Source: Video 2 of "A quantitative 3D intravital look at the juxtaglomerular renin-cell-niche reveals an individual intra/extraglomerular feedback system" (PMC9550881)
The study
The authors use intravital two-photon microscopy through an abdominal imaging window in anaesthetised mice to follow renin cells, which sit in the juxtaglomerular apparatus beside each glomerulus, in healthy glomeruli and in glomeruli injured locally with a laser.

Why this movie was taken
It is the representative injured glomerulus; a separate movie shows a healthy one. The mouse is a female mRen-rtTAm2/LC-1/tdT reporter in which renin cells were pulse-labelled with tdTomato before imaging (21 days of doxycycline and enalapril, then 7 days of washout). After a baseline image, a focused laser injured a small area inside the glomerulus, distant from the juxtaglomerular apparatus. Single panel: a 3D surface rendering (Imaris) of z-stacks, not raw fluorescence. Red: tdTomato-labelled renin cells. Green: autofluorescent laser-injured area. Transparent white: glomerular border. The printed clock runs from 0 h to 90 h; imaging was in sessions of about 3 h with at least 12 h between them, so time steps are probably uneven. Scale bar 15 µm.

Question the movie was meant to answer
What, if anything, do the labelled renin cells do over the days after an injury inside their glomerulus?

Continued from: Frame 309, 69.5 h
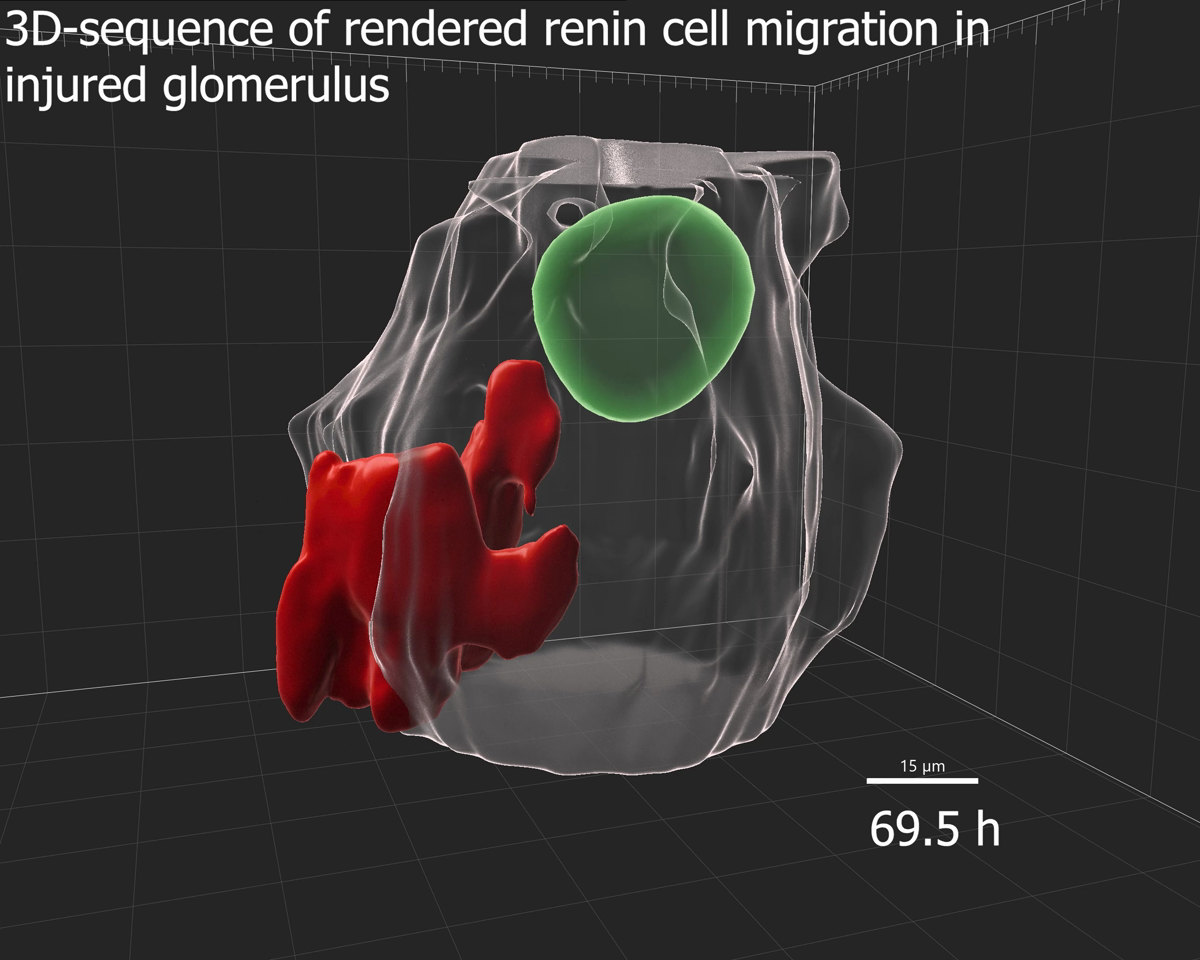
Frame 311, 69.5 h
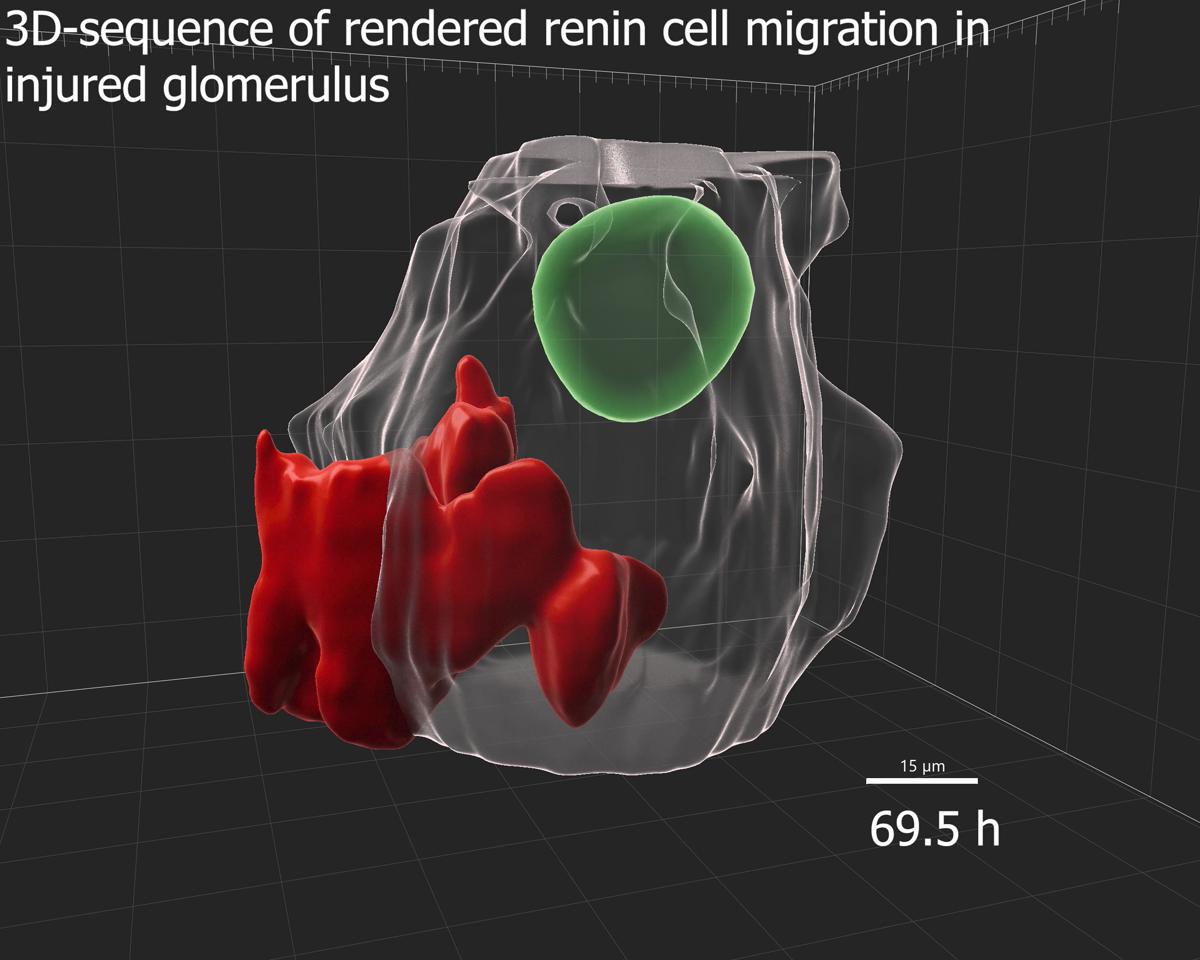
Renin-lineage label now spreads much further across the glomerulus, but not simply toward the wound. From the mid-flank it reaches about 12 µm further inward, ending in a body-sized mass with a downward taper, and a broad shoulder joins it to the main cluster. The column that lay beside the lesion has drawn back, leaving a gap of roughly 7 µm in projection, and its head is now a narrow peak. The new shoulder covers the place where its fine downward process hung, so the fate of that process cannot be told.

Loss in one place with gain in another is hard to explain by threshold alone, so some cells may be retracting. The gain is weaker evidence of travel: the inward mass lies where a separate body appeared briefly at 68.5 h, reaching the same inward limit within 1 µm and covering about two thirds of its footprint. Those cells were probably already there, dropped from the surface and now included again. The cluster also spreads about 4 µm outward, so segmentation or alignment may contribute there too. The mass is seen through the near side of the glomerular border, which places it inside that boundary. The printed clock has lagged before, so no speed follows.

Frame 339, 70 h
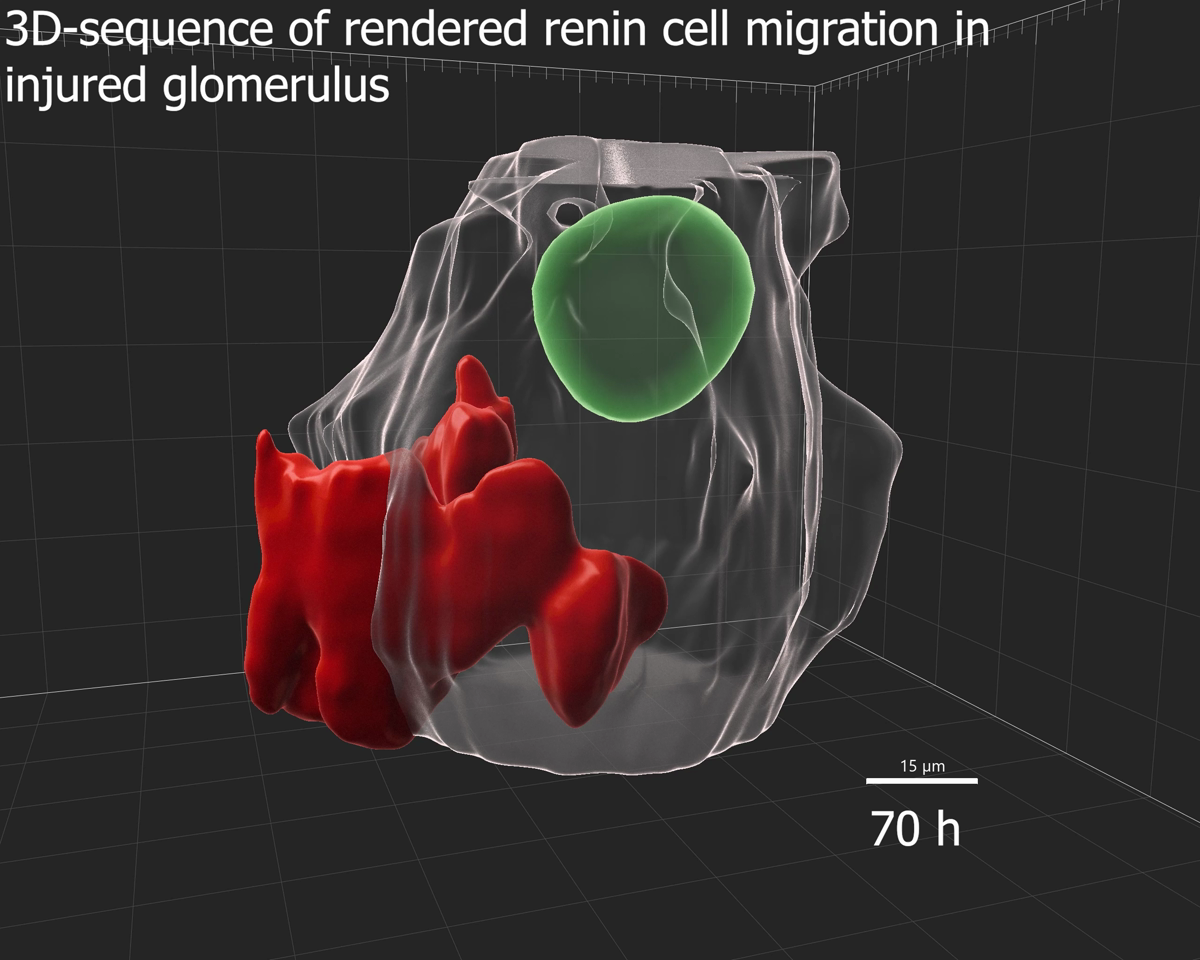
The renin-lineage cells show no change as the clock moves from 69.5 to 70 h: the broad shoulder, the tapered inward lobe and the narrow peak below the lesion all keep the same outlines. As at 69 h, this is probably one volume whose printed time updated late, so it does not show that the cells have paused.

The new spread therefore probably belongs to the step from 69.5 to 70 h. Read as travel, an inward gain of about 12 µm would mean roughly 24 µm per hour, fast for a mesenchymal cell body crossing dense mesangial matrix, and half an hour is too short for growth or division to supply the mass. Because a body was already outlined in nearly the same place at 68.5 h, renewed detection of cells that were already present is the likelier source of most of it. The labelled cells' presence inside the glomerulus is better supported than any movement during this step.

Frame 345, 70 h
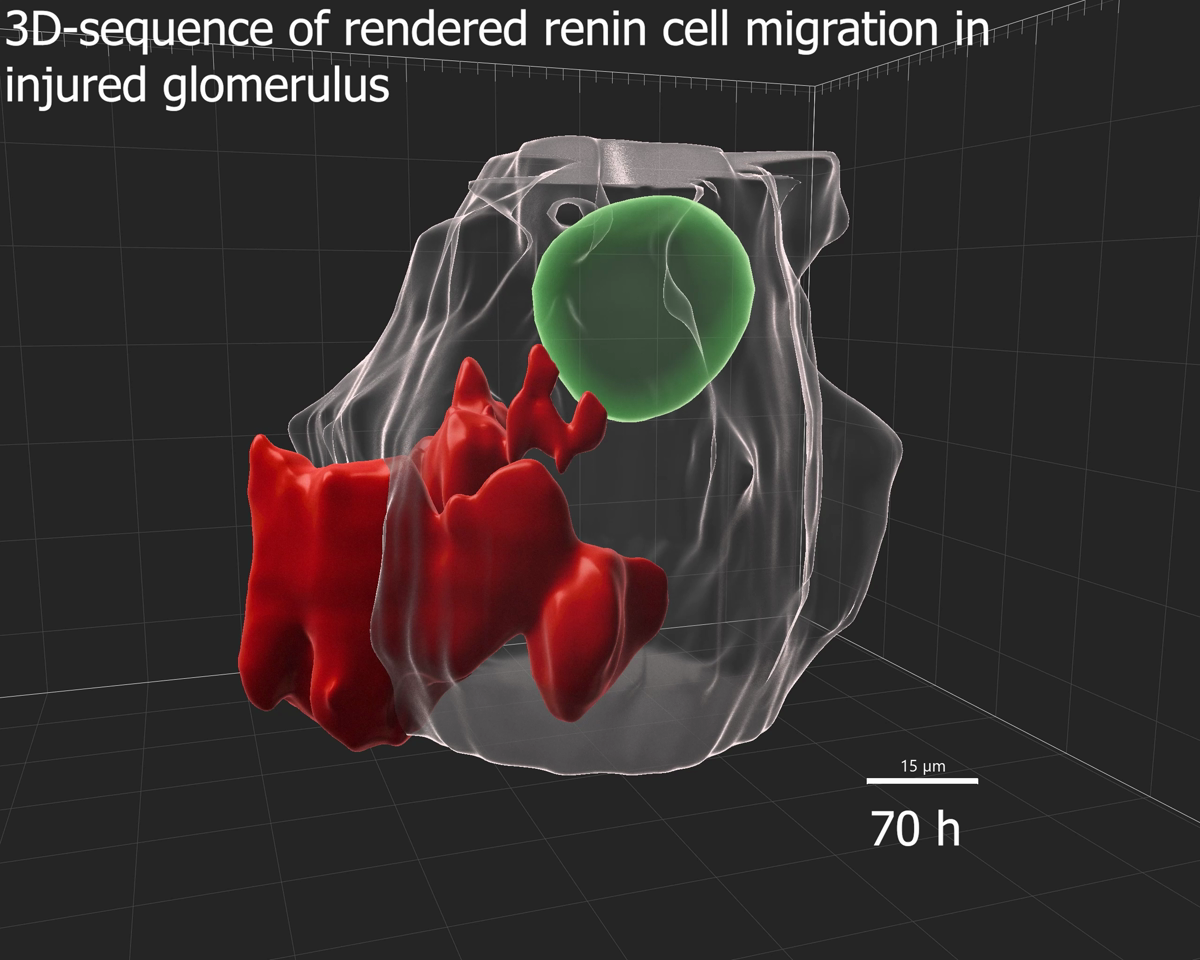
Renin-lineage label has reached the wound margin as a branched structure that was absent from the previous volume. It spans about 13 by 17 µm, and two of its arms, each about 3-4 µm thick, meet the lesion's edge in projection. Its lower end tapers against the column, so it could be a branching protrusion from a cell there or a separate cell. The column's peak, the mid-flank lobe and the main cluster barely change, so a looser threshold across the whole volume is unlikely.

The shape would suit a cell wrapping its arms around capillaries or damaged matrix, somewhat as mesangial cells do, but shape alone does not show a change of identity. Building so much structure in about half an hour would be fast. Dim arms crossing the detection threshold, or lesion autofluorescence leaking into the tdTomato channel, could contribute, and a separate labelled body also came and went at 68.5 h. Depth leaves contact unproven; persistence would strengthen the case for cells engaging the wound.

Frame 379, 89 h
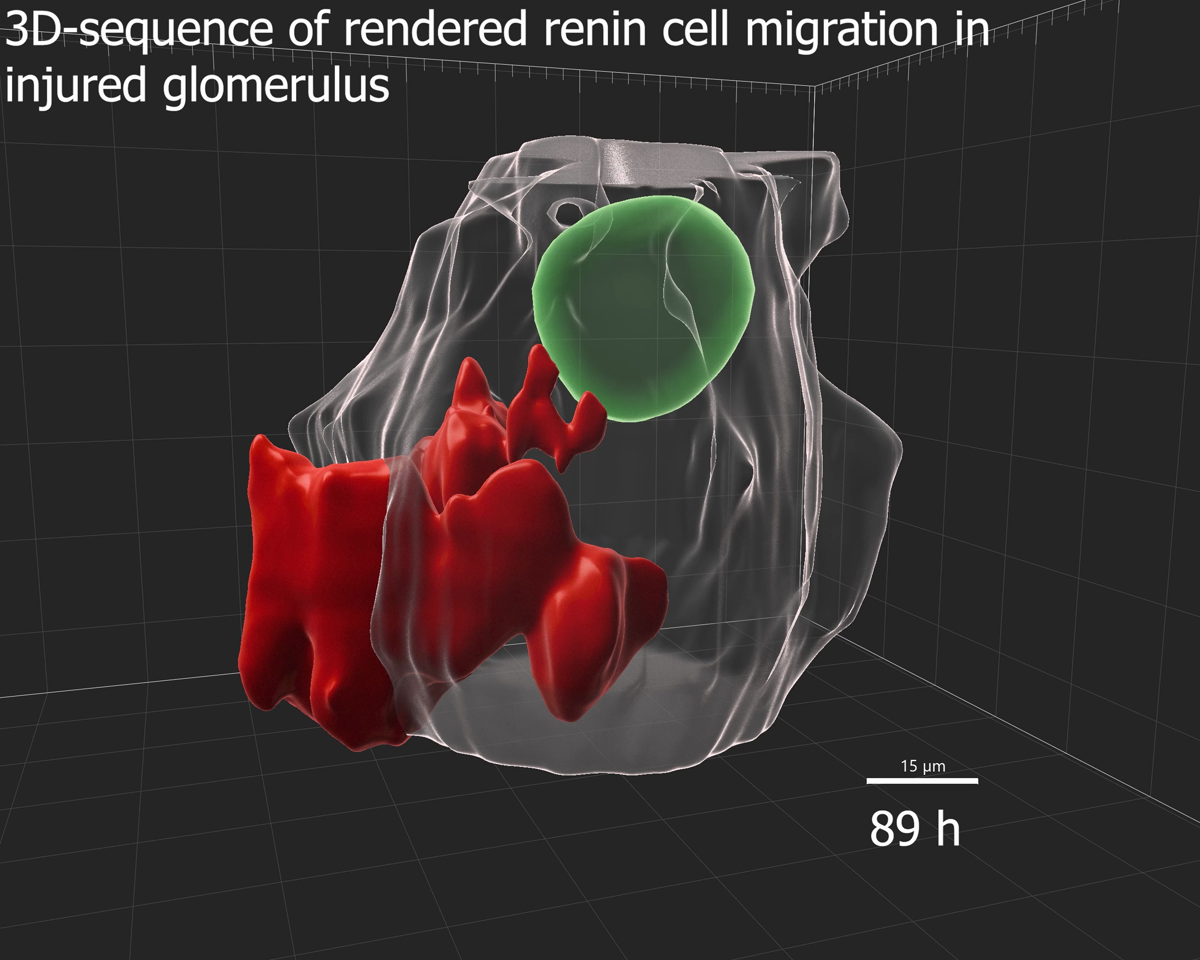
The renin-lineage cells show no change as the clock jumps from 70 to 89 h: the branched structure at the wound margin, the column's peak, the inward lobe and the main cluster all keep the same outlines. Living cells would not hold them so exactly for 19 h, so this is probably one volume with a late-updating clock, as at 69 and 70 h.

That revises my last note: the branched structure probably formed between 70 and 89 h, not within half an hour. About 17 µm of branching over 19 h averages roughly 1 µm per hour, well within reach of cell extension or migration, and division could also have contributed. If so, the other lobes barely changed over that gap, which would suit cells that have settled on matrix while one region advanced. The held view is not independent evidence that the branches persist, and depth still leaves wound contact unproven.

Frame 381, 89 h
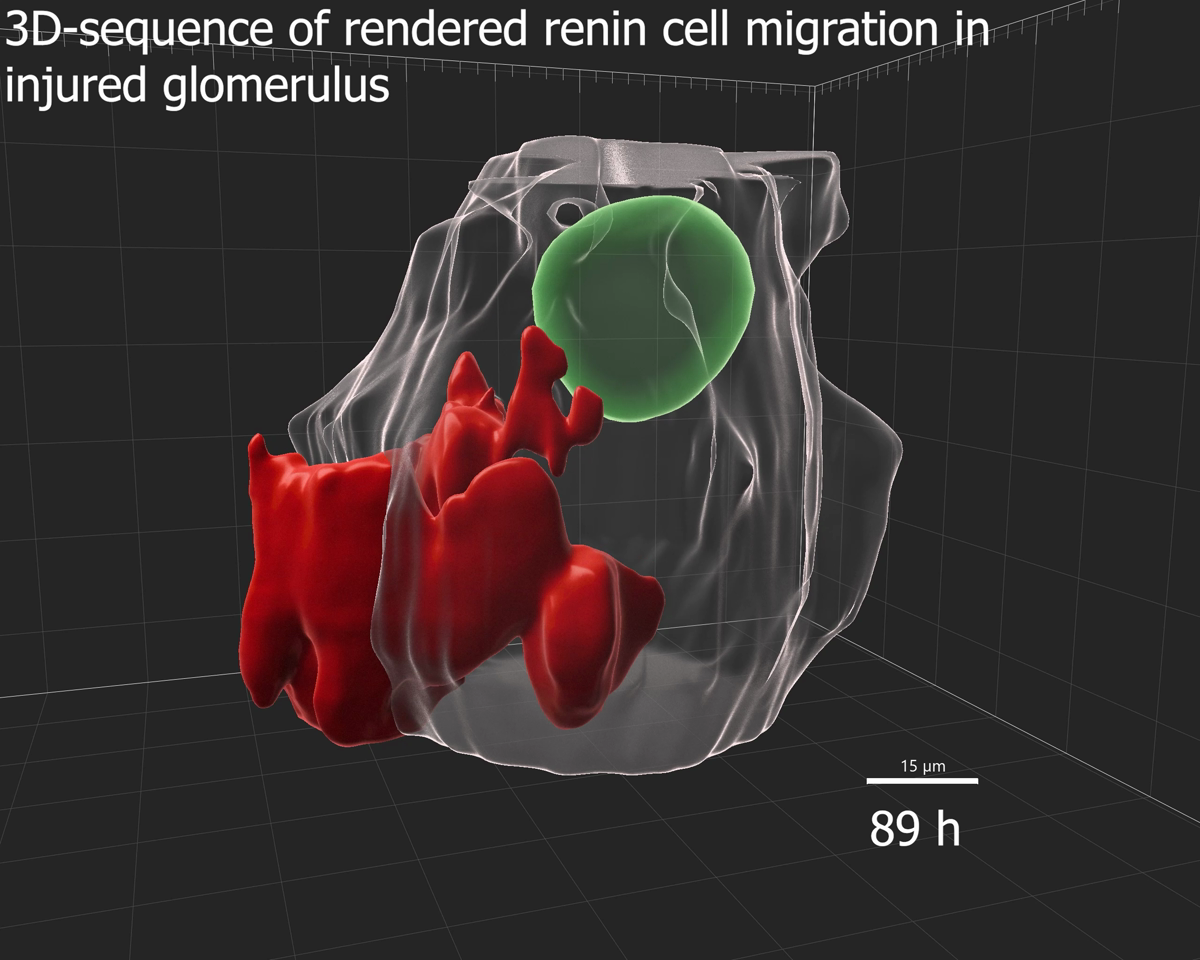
The renin-lineage cells keep their branched structure at the wound margin in a newly changed volume, giving the first independent evidence that it persists. Its upper arm has climbed about 2-3 µm along the lesion's edge, the second arm still meets the edge in projection, and its base looks broader where it meets the column. That favours an arm of a cell in the column, or one closely joined to it, over a passing detection artefact, although depth still hides true contact.

The other cells are only reshaping: the column has a small new spike, the inward lobe's lower end is blunter, and the outer corner of the main cluster has narrowed to a thin point. The cluster's lower edge has drawn up slightly while the arm lengthened, so one looser threshold explains this poorly. These cells are probably probing while anchored to matrix. The clock still reads 89 h but has lagged before, so I would not give a speed.

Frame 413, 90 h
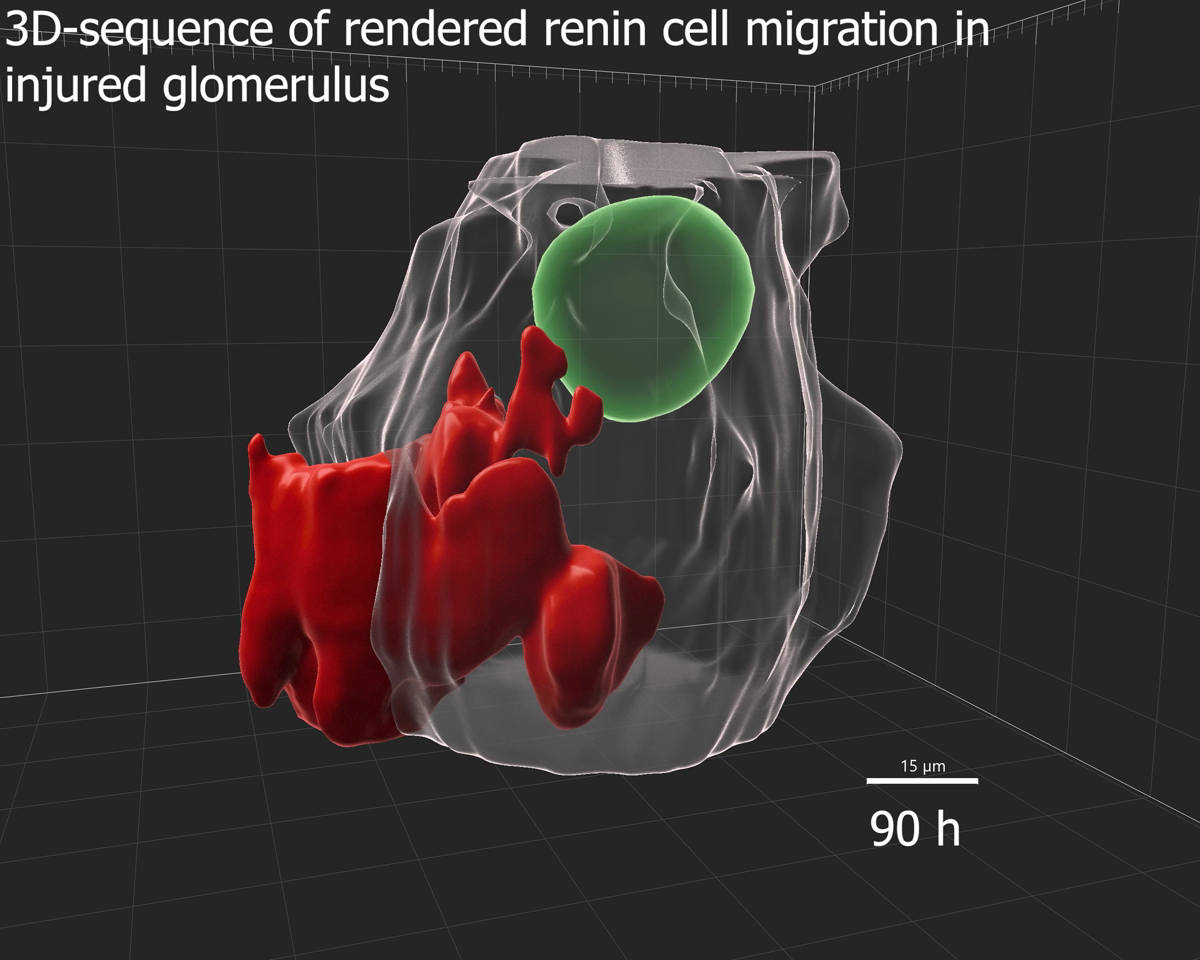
The renin-lineage cells show no change as the clock moves from 89 to 90 h: the branched structure, the column's spike, the inward lobe and the main cluster keep the same outlines. As before, this is probably one volume with a late-updating clock, so the reshaping in my last note probably belongs to the step from 89 to 90 h. The upper arm's climb of 2-3 µm would then be about 2-3 µm per hour, plausible for actin-driven extension, and the branches' persistence is shown for only about an hour.

Near four days after injury, labelled cells that began at one flank extend into the tuft and meet the wound's edge in projection, while much of the labelled mass stays at the original site. Protrusion followed by cell-body migration would explain the final arrangement, but division and changed detection are not excluded. In this study's healthy glomerulus the labelled cells stay one compact mass for about 91 h, without such lobes or branches, although their outline also grows about 1.4-fold and fine processes appear. That favours a response to injury without proving it from one glomerulus of each kind. Division, wound contact and conversion to mesangial cells remain unshown.

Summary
Renin cells in the juxtaglomerular arteriolar wall secrete renin to support blood pressure and filtration. In other work, pulse-labelled renin cells entered injured tufts, lost renin and carried mesangial markers by day 7 [PMC5957372]. The tdTomato label should persist through such a change, so it reports origin, not current secretion.

At 0 h, the labelled cells formed one compact cluster at one flank. From 1 to 3 h, they extended and withdrew fine processes, but no cell body visibly left. By 68 h, a slender arm reached toward the lesion. At 68.5 h body-sized lobes lay inside the tuft, in a step that almost doubled the labelled outline and so probably includes changed detection. From 69.5 to 70 h, the column near the wound drew back while label spread deeper, though a body had already been outlined briefly in that place at 68.5 h. Between 70 and 89 h, a branched structure appeared that met the lesion's edge in projection, while much labelled mass stayed at the original flank. Protrusion followed by cell-body movement would explain the overall course. The printed clock often updates after the cells change, so short-interval speeds are unreliable.

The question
The movie answers this partly. Labelled renin-lineage cells first reshape locally, and over three to four days the label comes to occupy the injured glomerulus. The 0 and 3 h frames show the cluster still at its flank; the 68.5 and 69.5 h frames show broad intraglomerular lobes, and the 90 h frame shows branches at the wound margin in projection. In the companion healthy glomerulus, the labelled cells stay one compact mass to 91.5 h without such lobes or branches. Its outline still shifts by several micrometres, puts out fine processes and once loses and regains over a third of its area within half an hour. Early fine processes are therefore not specific to injury, and abrupt jumps in outline are not proof of movement. Migration is the likeliest reading of the final arrangement, but individual cells are not tracked, and division, segmentation or alignment may contribute. Wound contact, replacement of mesangial cells and repair are not shown. One glomerulus of each kind cannot establish that injury caused the movement.

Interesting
1. The labelled outline grows about 3.4-fold in this view, inward and also outward away from the lesion, against about 1.4-fold in the healthy glomerulus. This could mean proliferation, hypertrophy or arteriolar remodelling as well as migration. Confidence is low, because much of the growth comes in abrupt steps that suggest thresholding or alignment. Raw-volume measurements, EdU labelling and multicolour clonal tracing would test it.

2. The cells reshape unevenly: early processes withdraw, and later the wound-side column retracts while a branch grows nearby. They may be following mesangial matrix or capillaries and not a simple wound gradient. Confidence is moderate for uneven reshaping, low for guidance. Imaging single cells with labelled matrix and vessels, with and without PDGF receptor inhibition, would test it.

3. The late wound-margin structure branches and persists through one changed volume, while the original site stays occupied. Some cells may become mesangial-like as others keep secreting renin. Confidence is low, since shape does not show identity and lesion autofluorescence could leak into the channel. Spectral imaging, then staining the same glomerulus for renin and mesangial markers, would test it.

